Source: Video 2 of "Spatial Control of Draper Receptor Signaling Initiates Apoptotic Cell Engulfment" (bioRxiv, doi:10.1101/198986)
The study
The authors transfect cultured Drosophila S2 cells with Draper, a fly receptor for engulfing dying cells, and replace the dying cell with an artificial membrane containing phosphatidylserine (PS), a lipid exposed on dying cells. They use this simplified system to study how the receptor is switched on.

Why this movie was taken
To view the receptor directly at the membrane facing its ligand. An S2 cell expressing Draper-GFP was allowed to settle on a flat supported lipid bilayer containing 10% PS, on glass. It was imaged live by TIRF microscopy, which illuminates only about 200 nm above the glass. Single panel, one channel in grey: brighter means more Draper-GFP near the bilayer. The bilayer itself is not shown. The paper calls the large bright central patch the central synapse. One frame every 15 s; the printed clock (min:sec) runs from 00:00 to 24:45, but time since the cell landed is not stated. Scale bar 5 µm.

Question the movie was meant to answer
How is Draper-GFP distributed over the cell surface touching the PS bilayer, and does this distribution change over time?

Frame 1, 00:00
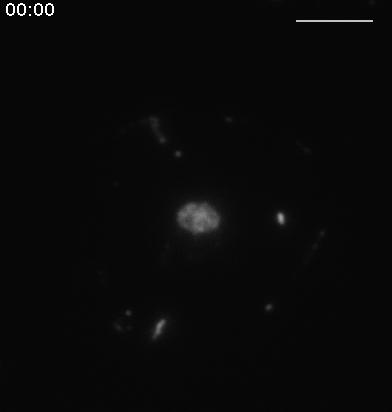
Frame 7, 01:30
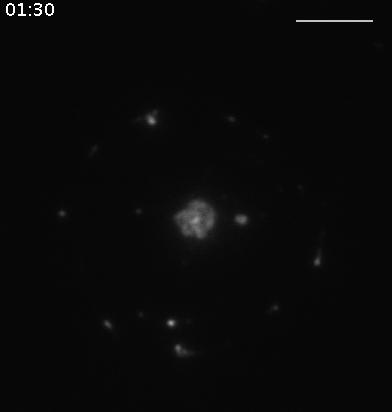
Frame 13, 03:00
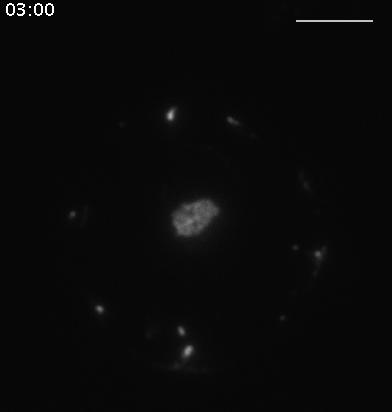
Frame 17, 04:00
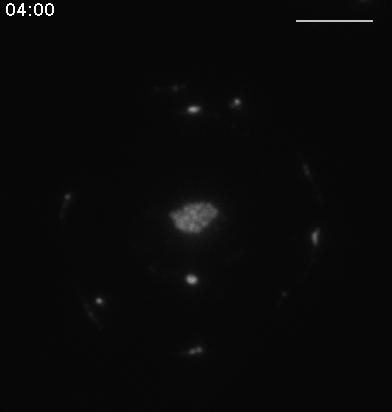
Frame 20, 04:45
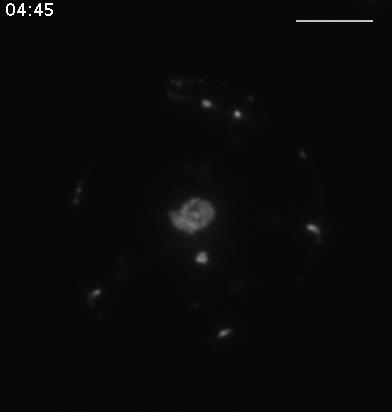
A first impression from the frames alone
Central synapse holds a set size despite repeated Draper deliveries. Frames: seven clusters visibly join the synapse, with probable smaller arrivals. It swells briefly around large ones (13:00 knob, smaller again by 14:00) but stays about 3 by 2 µm, and it ends dimmer rather than brighter. The notes put the cargo at roughly half the patch's signal in total. Inference: receptor input is balanced by loss (endocytosis, escape of single receptors into surrounding membrane), or the contact area has a mechanical limit. Bleaching can explain the dimming and could hide denser packing, but it does not by itself explain a steady area. A size limit would cap the receptor pool in a contact that cannot close into a phagosome.

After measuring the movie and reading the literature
Receptor patch fed repeatedly, no net growth
In one fly cell on a lipid surface, the central patch of an engulfment receptor widened clearly after four of seven tracked receptor clusters joined it, yet showed no net growth in area over 25 minutes, and the movie cannot show whether receptors left or whether they packed more tightly while the label bleached.

First, what is missing: the movie has no bleaching control and no endocytosis block, so the proposed balance of input and loss cannot be tested here.

When a fly cell expressing Draper settles on a phosphatidylserine bilayer it tries to engulf a flat surface and cannot. Draper clusters form at its edge and flow to a central patch. The first reader noticed that the patch is fed repeatedly but does not get larger.

That holds in this one cell. Area averaged 5.15 µm² over 100 frames, trend -0.009 µm²/min (95% -0.034 to +0.016), flat across fractional thresholds and slightly declining at fixed ones. Seven tracked clusters carried 37.7k units, 44.6k with small arrivals, or 42-50% of the patch's starting signal. Retained at patch density, this would have added about 2.5-2.9 µm².

The patch is not static. Area rose by at least 0.4 µm² in 4 of 7 arrivals, against 0 of 40 overlapping event-free windows; one rose by 0.2 and two fell slightly. After the four clear rises it took 1 to 5.5 min to regain the earlier area.

The cause is undecided. A single decay of 3.6% per minute plus the cargo reproduces the trace, and other cargo totals fit almost as well with 3.0-4.3%. If that decay is bleaching, little was lost and density roughly doubled. If bleaching is 2% per minute, about half the delivery was lost. After the four swellings, area shrank while median brightness held and fixed-circle signal fell no faster than in quiet windows, which weakly favours compaction. Against pure bleaching, decay slowed late and clusters in flight dimmed little, though they also gather receptors.

A set size does not generalise. Of three other movies, one Draper cell plateaued at 17-19 µm² as its supply fell, a synthetic-receptor patch kept growing, and one was untestable. A common mechanical limit is unlikely; a limit private to this cell is not excluded.

The paper describes flow, fusion and repopulation and shows this cell's first 2 min; none of the figures opened plots synapse size or content over time. In T cells, continuous delivery to a maintained centre with receptor removal is known. What is left is a measured Draper example from one cell, without mechanism. Photoconvertible Draper, or two frame rates, would separate bleaching from loss.

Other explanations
1. Input balanced by loss (endocytosis, shedding, escape), 40%. Test needed: bleaching control or endocytosis block; not available. For: if bleaching is 2% per min, 20k of 44.6k was retained; if 1%, none. Against: bleaching alone gives the same trace; loss after swellings is not clearly faster than in quiet windows by fixed circle; no rise in surrounding haze after the large fusion; no vesicle seen leaving, though 15 s single-channel TIRF could not show internalisation.

2. Mechanical limit on area, under 10%. Against: the patch repeatedly reaches 5.7-6.3 µm²; another cell holds 17-19 µm²; Video 6 keeps growing. A limit private to this cell is not excluded.

3. Falling supply. Peripheral signal falls 47.7k to 16.7k, so late non-growth says less. It cannot explain the two returns within 1.25 min.

4. Threshold or display artefact, unlikely: flat at four fractional thresholds; patch not saturated in the frames sampled.

5. Axial lift of the patch, dimming or shrinking it in TIRF: not testable here.

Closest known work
Nearest opened: PMC4923147 (keyword passages), a TCR microcluster review. Clusters form continuously at the edge and move to the cSMAC, described as a site of TCR endocytosis and degradation; when new peripheral clusters are halted the cSMAC is maintained. Same: continuous delivery to a maintained centre with proposed removal. Differs: TCR; no delivery-by-delivery area ledger in the passages read. Left as new: only the numbers for Draper in one cell (no net area growth over 7 tracked arrivals); no mechanism.
PMC9963302 (keyword): TCR leaves the synapse by clathrin/ESCRT ectosomes, then trans-endocytosis. Direct removal evidence, which is lacking here.
PMC12936205 (keyword): inward flow and clearance maintain antigen receptor homeostasis; some clusters move outward.
PMC4789268 (opened): FcγR-IgG clusters in frustrated phagocytosis flow inward and accumulate centrally. Same geometry; no central size or turnover in the part read.
PMC8092387 (keyword): review of Draper-family signalling; no synapse-size result returned.
PMC3656144 and PMC11228867 (search openings only): clathrin/AP2 and endocytic machinery act with CED-1, so endocytosis is plausible. Lee et al. 2003, cited in PMC4923147, was not opened.

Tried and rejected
'Swells at every arrival and recovers within minutes', my earlier wording: rejected, 4 of 7 clear rises, 2 of 7 slight falls, recovery 1 to 5.5 min. Whole-frame signal as bleach reference: background rounding (7 vs 8 grey levels) shifts it about twofold near frames 39-46. In-flight clusters as reference: pooled 0.00 +- 0.02 per min, but one gains 28% per min by gathering or merging, so only a weak limit. Haze after the large fusion: no pulse. One-frame 11% drop at frame 55: also in a fixed circle, not shared by every spot; unresolved. Windows starting on post-fusion peaks are biased towards decline, and the null windows overlap and partly follow earlier events. Several small ledger entries were judged by eye. Video 4's last frame duplicates the previous one. The measurement detects growth where present (Videos 4 and 6).

